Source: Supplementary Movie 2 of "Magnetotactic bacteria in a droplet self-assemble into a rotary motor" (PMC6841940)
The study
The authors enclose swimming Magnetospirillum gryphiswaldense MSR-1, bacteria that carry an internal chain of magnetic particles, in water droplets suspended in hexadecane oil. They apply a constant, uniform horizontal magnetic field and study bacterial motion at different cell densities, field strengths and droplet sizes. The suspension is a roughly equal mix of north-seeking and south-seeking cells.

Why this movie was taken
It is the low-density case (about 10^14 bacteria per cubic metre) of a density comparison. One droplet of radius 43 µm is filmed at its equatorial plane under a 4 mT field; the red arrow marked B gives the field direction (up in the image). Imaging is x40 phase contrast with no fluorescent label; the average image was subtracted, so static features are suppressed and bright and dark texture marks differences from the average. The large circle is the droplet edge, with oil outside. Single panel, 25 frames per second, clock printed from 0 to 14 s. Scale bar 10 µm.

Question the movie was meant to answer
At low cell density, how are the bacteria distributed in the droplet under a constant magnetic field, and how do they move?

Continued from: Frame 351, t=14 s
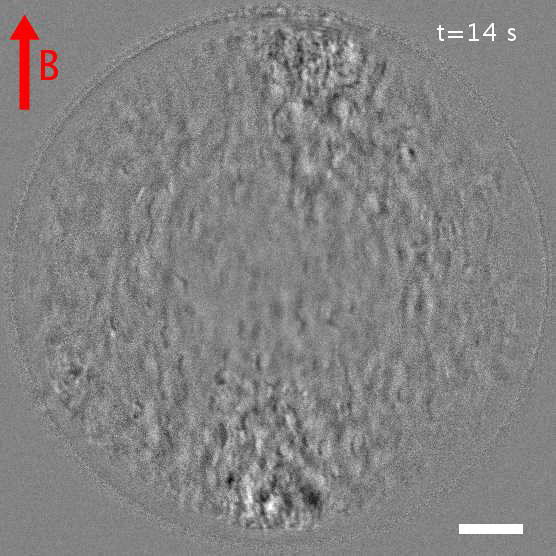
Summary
Magnetospirillum gryphiswaldense carries a magnetosome chain that turns the cell along the field, while its flagella provide thrust. With the moment measured for single cells (PMC5472611), magnetic energy at 4 mT is roughly 200 times thermal energy. A uniform field steers without pulling, so north- and south-seekers should swim to opposite ends of the droplet and be stopped by the oil. The cells are already split between the two field-facing poles at 0 s and remain so at 14 s; the sorting itself was not filmed. Within each gathering, texture loses half its pattern in 0.2–0.25 s, although some coarse patches last half a second or longer. The field-side population changes shape repeatedly and its inner tail leans toward one flank. The opposite gathering coarsens at irregular intervals, notably near 4.7, 6.4, 7.5, 11.2, 12.5 and 14 s, and is best aligned with B at 12.5 s. Beneath this churn, the inner parts of both gatherings drift away from their walls at about 0.5–1 µm/s on average. Between the poles, sparser cells lie mostly along B, many barely advancing. Probably thrust toward the wall balances jostling and this weak backflow, giving a steady but agitated state.

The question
The movie answers the question partly. Distribution is clear: the bacteria concentrate at both field-facing poles, with a sparser interior, as the frames at 0, 4.2, 7.24, 10.96 and 14 s all show. Opposite swimming polarity is the likely cause, but no field reversal identifies the two types here. Motion is less clear. Cells reshuffle within the gatherings, and collective flow is weak: texture drifts slowly inward from both poles and veers toward opposite flanks, and a bright speck beside the field-side gathering moves about 5 µm the same way between 4.92 and 9 s. The denser droplet of the same study shows jets of 7–9 µm/s. Some of the apparent texture drift could come from stripes running along rolling spiral bodies. One interior swimmer could be followed, for about 20 µm opposite to B at 11 µm/s (3.1–5 s). Speeds inside the gatherings, transit between poles and out-of-plane flow remain unresolved.

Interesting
Some cells align and even spin without advancing. Several hold their places to within about 1 µm while their curved bodies roll four to five times a second, most clearly at 1.1–4 s beside the field-side gathering and 2.3–5 s in the middle; the true rate could be higher, because 25 frames per second may undersample it. Their flagella probably turn without net thrust, for example by opposing each other, or the cells may be held at a surface. MSR-1 roll visibly as they slow (PMC6817740). Confidence is fairly high for the rolling, moderate for the cause. Others show no such roll and may be non-swimmers. Faster imaging with stained flagella, or a field reversal, which should flip magnetic cells in place, would separate these.

The inward drift hints at the onset of polar jets. In a related species, cells held at a wall drive backflow that carries neighbours off it, and modelling finds no minimum density (PMC7419309). Confidence is moderate. Passive tracer beads at several densities would test it.

Other bodies turn or lie across B, at 2–3.4 s and 12.28–13.48 s. They may have weak magnetosome chains, or be bent, dividing pairs. Confidence is moderate to low, because roll and defocus look similar. Electron microscopy and rotating-field tests could separate these.

A textured patch stays by the wall on one flank, well away from both poles, throughout. It changes more slowly than the gatherings, and droplet shift explains only about a third of its variation. Cells may adhere there and wriggle. Confidence is low, since out-of-focus debris is possible. Rotating the field would help: attached cells should stay while free swimmers migrate.

